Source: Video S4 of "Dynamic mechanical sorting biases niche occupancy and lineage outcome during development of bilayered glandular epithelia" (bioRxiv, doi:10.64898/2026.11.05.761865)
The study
The authors culture embryonic mouse mammary, lacrimal, salivary and prostate tissue outside the body, together with organoids, and film them to ask how cells of the outer (basal) and inner (luminal) epithelial layers come to be arranged.

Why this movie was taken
It is one of four overview movies, one per gland, describing the explant culture. This one is the prostate: the urogenital sinus was dissected from an embryo at embryonic day 15 (E15) and grown with its own mesenchyme on a floating culture insert at an air-liquid interface, in medium containing dihydrotestosterone. Single panel, transmitted light (brightfield, greyscale), with no fluorescent marker; straight seams suggest stitched image tiles. No drug treatment or mutation is mentioned; genotype is not stated. The first frame corresponds to E15 plus 3 days in culture. 40 frames; frame interval and total duration are not stated for this movie, and no clock is visible. Scale bar (white, bottom right) 50 µm according to the caption.

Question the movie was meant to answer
Does the shape or internal structure of the explant change during culture, and if so, where and how?

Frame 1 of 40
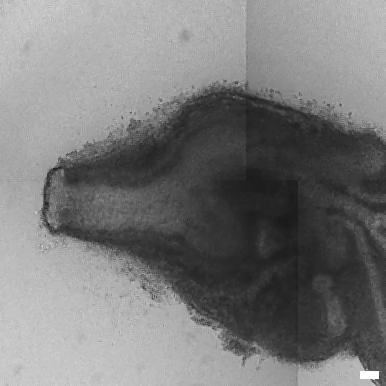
The urogenital sinus is the embryonic tube that gives rise to the prostate: an endodermal epithelium wrapped in mesenchyme. From other work, dihydrotestosterone acts first on androgen receptors in the mesenchyme, which then signals the epithelium to push out solid buds, normally from about E16.5-17.5 in mice. These buds elongate, branch and later open lumens as basal and luminal cells sort into layers. The culture keeps both tissues and supplies the hormone, so the movie asks whether the explant can reshape itself outside the embryo, and where.

After three days the organ is intact and still regionalised. A narrow tubular neck, with a paler core between denser walls, widens into a thick body; the core is probably the epithelial canal or its lumen, and the walls mesenchyme. Within the body, pale elongated profiles and curved bands may be epithelial buds or ducts already in place, though some could be Wolffian-derived ducts or folds. Loose cells fringe the flanks, probably mesenchyme migrating onto the insert or cells shed from the cut surface.

Contrast here reflects tissue thickness and density, so basal and luminal cells cannot be told apart, and the darkest central block is partly a tile-stitching effect. One frame cannot show growth.

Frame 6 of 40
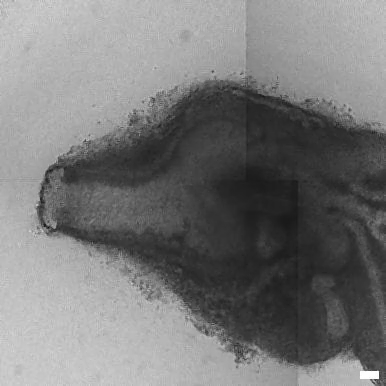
The explant is spreading slowly at its margins while its internal layout holds. The capped end of the neck has advanced by roughly 10 µm and the shoulder of the body has bulged out by about 15 µm. Landmarks deep in the body stay almost in place, so this is not simply the whole organ drifting. The rim closing the neck keeps its width, but cells now collect outside its lower corner, which suggests crawling or shedding along that edge. Mesenchymal spreading, growth and flattening of the tissue on the insert could all contribute, and brightfield cannot separate them.

Inside, the clearest change is in the pale club-shaped profile in the body: its shaft has widened from about 45 to 55 µm and cleared, and its rounded end has broadened. A lumen filling with fluid or an enlarging duct would look like this, but so would thinning of the overlying tissue. Where the neck opens into the body, a faint dark slit begins to notch the core's lower border, possibly a first fold in the epithelium. The neck's core and the curved bands keep their arrangement, and no bud or branch is evident yet, so any epithelial remodelling so far is modest.

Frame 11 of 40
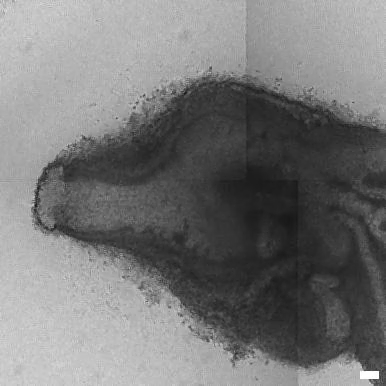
The explant keeps spreading, and the neck tip now shows how. The rim has advanced by roughly another 15 µm, while the blunt ends of the dense walls behind it have hardly moved. A thin, translucent zone between them has therefore widened, so the neck is gaining a sheet of cells at its tip more than it is lengthening as a tube. Cells probably migrate from the cut end behind a dark leading margin, though a stretching membrane or a tissue flap could look similar. The fringe along the neck's upper flank also rounds outward, and beside the lower flank the first loose cells appear well away from the tissue, consistent with mesenchymal outgrowth.

Inside, the core's border starts to notch on both sides. Along the lower wall the slit darkens, shallow notches form on its neck side, and pale, stubby lobes show on its deeper side. Beneath the deep part of the shoulder, a single dark spot marks a first cleft between two faint lobes. These are the first hints of epithelial buds or folds, still too shallow to tell which, and clearing of the tissue may be helping to reveal them. The pale club-shaped profile keeps widening, and its head has become a broader, flatter slit, as expanding or bending lumens or thinning tissue would produce.

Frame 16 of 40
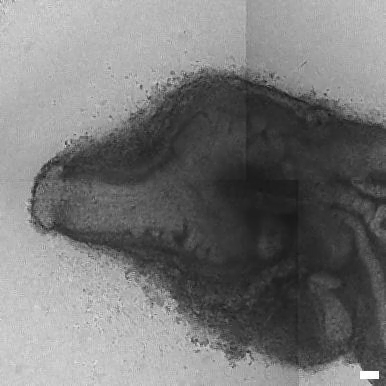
The explant is still spreading, but the more informative change is now inside: the border between the pale core and the denser wall is becoming more sculpted. Beneath the bulging shoulder, a smooth, blurred border gradually resolves into a sharper contour with a small hooked end and short, fine lines beside it. Deeper in the body, the single cleft sharpens and the lobes on either side of it become rounder. Along the opposite wall, dark notches and the pale lobes between them also become clearer. If this is the epithelial-mesenchymal interface, the epithelium is probably folding or starting shallow buds, but thinning tissue or a focus change could reveal existing folds, and none has yet grown into a branch.

The shoulder has pushed out by roughly 15 µm and the neck tip by a little under 10 µm. The translucent zone at the tip has turned greyer, which fits cells filling in behind the edge. Beside the neck's lower flank, loose cells nearly double in number and now reach more than 130 µm from the tissue. Their appearance progressively farther out suggests mesenchymal cells migrating over the insert, though shedding could contribute. The club-shaped profile keeps widening in its shaft while its head lengthens into a slanted wedge, consistent with an expanding or bending lumen.

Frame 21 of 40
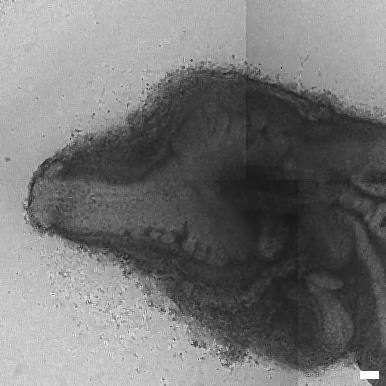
The epithelium now looks more convincingly as if it is budding, at the border already being sculpted. Along the lower wall of the neck, the vague pale lobes resolve over successive frames into a row of rounded knobs separated by dark clefts. Opposite them, beneath the shoulder, the core's border gains a sharper notch, and the fine lines nearby become narrow, curved outlines. Deeper in the body, the existing cleft enlarges, and a second notch appears in the flank of the large lobe beside it, so that lobe begins to look divided in two. This could be early branching, or two overlapping buds coming into view. Several neighbouring knobs fit early prostatic buds pushing from the urogenital epithelium into mesenchyme, as dihydrotestosterone is known to induce. They remain short, and tissue thinning could still be revealing folds that were already there.

Outgrowth continues: the neck tip advances by a little under 10 µm and the shoulder's flank by roughly 10-20 µm, while the neck's core stays broadly unchanged. Remodelling is therefore local, not simple stretching of the whole organ. The head of the club-shaped profile lengthens further as a slit and its shaft widens again, so an expanding or bending lumen remains possible.

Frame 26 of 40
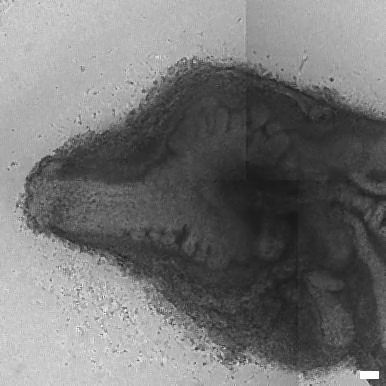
The epithelium is probably budding on both sides of the core now. Beneath the shoulder, the faint curved outlines resolve into a row of narrow, finger-like profiles. Deeper in the body, the dark cleft now looks forked, with a small lobe set between two larger ones. The outermost lobe's tip moves roughly 20 µm toward the flank while the inner end of its cleft stays put, so this bud is probably lengthening. Across from it, the deepest lobe of the lower wall also advances by a little under 10 µm, and another small knob becomes distinct on the neck side, extending the row. The lobes sharpen with some back-and-forth in clarity, so focus still affects how well they show. Paired rows fit hormone-induced prostatic buds emerging at many sites along the urogenital epithelium, with mesenchyme probably filling the clefts. The fork could mean one bud is dividing or that buds overlap, and no lumen opening is evident.

At the margins, the shoulder's fringe and the neck tip each advance by roughly 10 µm. The tip's thin rim has broken up into a broad, granular border, which supports cell migration over a stretched membrane. The sac of the club-shaped profile still widens, by about 5 µm, so its lumen may be expanding slowly.

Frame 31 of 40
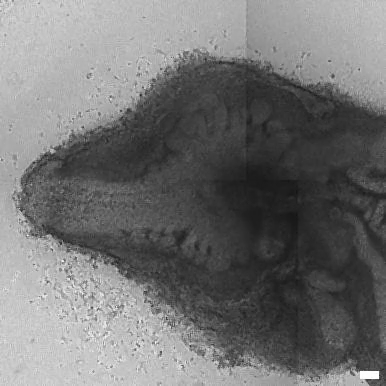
The epithelial buds beneath the shoulder now appear to be elongating. Their narrow, finger-like profiles gain rounded, arched ends, the tips move roughly 10-15 µm farther toward the flank, and another curved outline emerges beside them on the neck side. The tissue margin advances by a similar distance, so spreading may carry the tips. The inner ends of the clefts, however, stay in place, which favours real bud extension into mesenchyme. Along the opposite wall, the deepest lobe advances by about 10 µm and the clefts beside it sharpen into dark slits, while the knobs nearer the neck stay short and the clefts between them blur. Buds in that row may therefore be growing at different rates, or pointing at different angles to the view. The forked cleft persists, but no bud has clearly branched.

Mesenchymal spreading continues: the neck tip and shoulder fringe each advance by roughly 10-15 µm. Beside the neck's lower flank, the scattered cells become denser and more connected, suggesting migration or proliferation on the insert, though shed cells could contribute. Deep in the body, a small ring about 30 µm across becomes distinct next to the end of a pale duct, perhaps a duct or lumen seen end-on. The sac of the club-shaped profile widens only slightly.

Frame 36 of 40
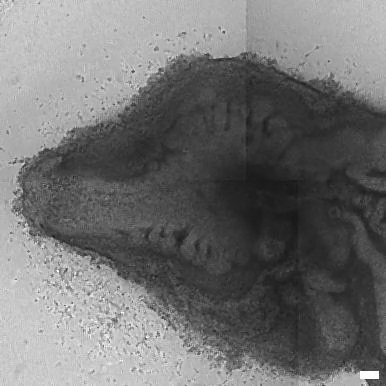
The epithelium continues to bud, and growth shows on both sides of the core. Along the lower wall, the rounded knobs between the dark clefts become better separated, and the deepest one reaches roughly 10 µm farther into the wall. Beneath the shoulder, the clefts between the finger-like buds darken and lengthen toward the flank, and the tips move outward by a little under 10 µm. One arched outline fades, so focus or overlying tissue affects individual contours, but the pale rounded ends remain visible throughout. A small rounded outline also emerges gradually beside the hooked notch on the neck side of the shoulder, probably another shallow bud. The two rows therefore still include buds at different stages, and I see no clear branching.

Outgrowth has shifted along the margin. The neck tip advances less than before, whereas its upper flank gains a lumpy cellular border that pushes out roughly 20-30 µm. The pale wedge beneath the shoulder's far edge becomes granular and greys over, consistent with mesenchyme filling a gap, though tissue folding could do the same. The ring beside the deep duct becomes brighter and sharper, while the club-shaped profile changes little.

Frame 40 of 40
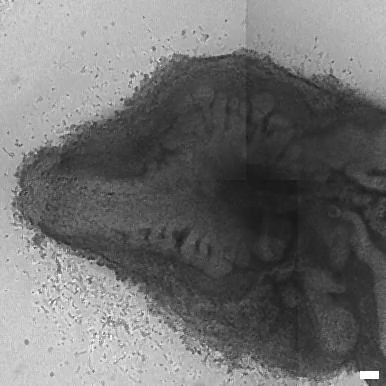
The epithelial buds beneath the shoulder now read as narrow stalks with rounded, swollen ends, separated by dark clefts. The ends stay in the same places through this interval and the outer one moves about 10 µm farther out, while small outlines at some tips vary in clarity from frame to frame, so focus explains those finer details. The clefts still end at the same inner points, which supports elongation of the buds over simple sliding of the tissue. The opposite row keeps its knobs and clefts with little added length. Neither row clearly branches, although the forked cleft deep in the body leaves that possible for one bud.

The neck tip and the shoulder's crest barely advance, while the flank between them still gains roughly 10 µm. Beside the neck's lower flank, loose cells regroup from frame to frame and some form elongated strands, including one next to the tissue edge. This supports motile mesenchymal cells over passive debris, although individuals cannot be tracked.

Across the movie, the explant spreads at its margins while probable prostatic buds emerge along both sides of the core, consistent with androgen-driven budding. Brightfield cannot show whether basal and luminal layers form inside them.

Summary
The urogenital sinus pairs an endodermal epithelium with mesenchyme. From other work, dihydrotestosterone acts first on the mesenchyme, which then induces the epithelium to form solid buds. No clock is shown, so times are frame numbers starting at E15 plus 3 days.

At frame 1 the explant has a neck with a pale core, probably the epithelial canal, and a thick body. By frame 11 the tissue has spread, a thin translucent zone has widened at the neck tip, and the core's border shows its first notches on both sides. By frame 21 cells have probably filled the zone at the tip, and rounded knobs line the core's lower border. From frame 26 finger-like profiles lie beneath the opposite shoulder; at frame 40 they resemble stalks with swollen ends. Both rows are probably prostatic buds, with mesenchyme in the dark clefts between them. Over the movie, the neck tip advances about 75 µm, the shoulder about 80-110 µm, and the visible tissue area grows by roughly a quarter. Loose cells, probably mesenchymal, spread outward beside the lower neck flank, most rapidly around frames 11-21.

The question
Yes, both outer shape and internal structure change. The explant spreads unevenly, most clearly at the neck tip and shoulder (frames 1, 11 and 40). Inside, rows of probable buds appear on both sides of the core where the neck opens into the body: notches at frame 11, distinct knobs at 21, and separated, longer profiles at 31 and 40. One bud beneath the shoulder roughly doubles in length between frames 16 and 40, from about 50 to 110 µm, as its tip moves outward and the inner end of its cleft stays put. The deepest lower-wall bud advances by about 45 µm from frame 11. This supports real elongation, although tissue spreading, thinning and focus contribute to how the buds look. No branching is clear; one forked cleft beneath the shoulder is a candidate. In the embryo, prostatic buds stay solid and unbranched before birth (PMC5831806), so short unbranched buds fit this stage. Without markers the movie cannot show how basal and luminal cells become arranged.

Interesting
1. The probable buds are fairly regularly spaced, with lower-wall clefts roughly 30-50 µm apart. Neighbouring buds might inhibit one another, or mesenchymal signals might set the spacing. In other work, overactive beta-catenin widens the interval between prostatic buds and reduces their number (cited in PMC6451354). I am moderately sure of the pattern, but not its cause. Imaging epithelial and mesenchymal reporters in three dimensions, with and without hormone, would test it.

2. The club-shaped profile deep in the body ends as a rounded sac about twice as wide as its original shaft, growing from about 45-50 to 85-95 µm. It widens most steadily through frame 21 and more slowly afterwards. Fluid could be expanding a lumen, or the tissue could be flattening. I am fairly sure of the widening and unsure of its cause. Lumen-marker staining and blocking fluid secretion would help.

3. Loose cells end up about twice as dense beside the lower neck flank as beside the upper, and far denser beyond about 130 µm from the tissue. They appear near the tissue first and farther out later, which suggests outward migration, though proliferation or shedding could contribute. I am confident of the asymmetry, though not of the cells' identity. Mesenchymal labelling, single-cell tracking and EdU would distinguish these.

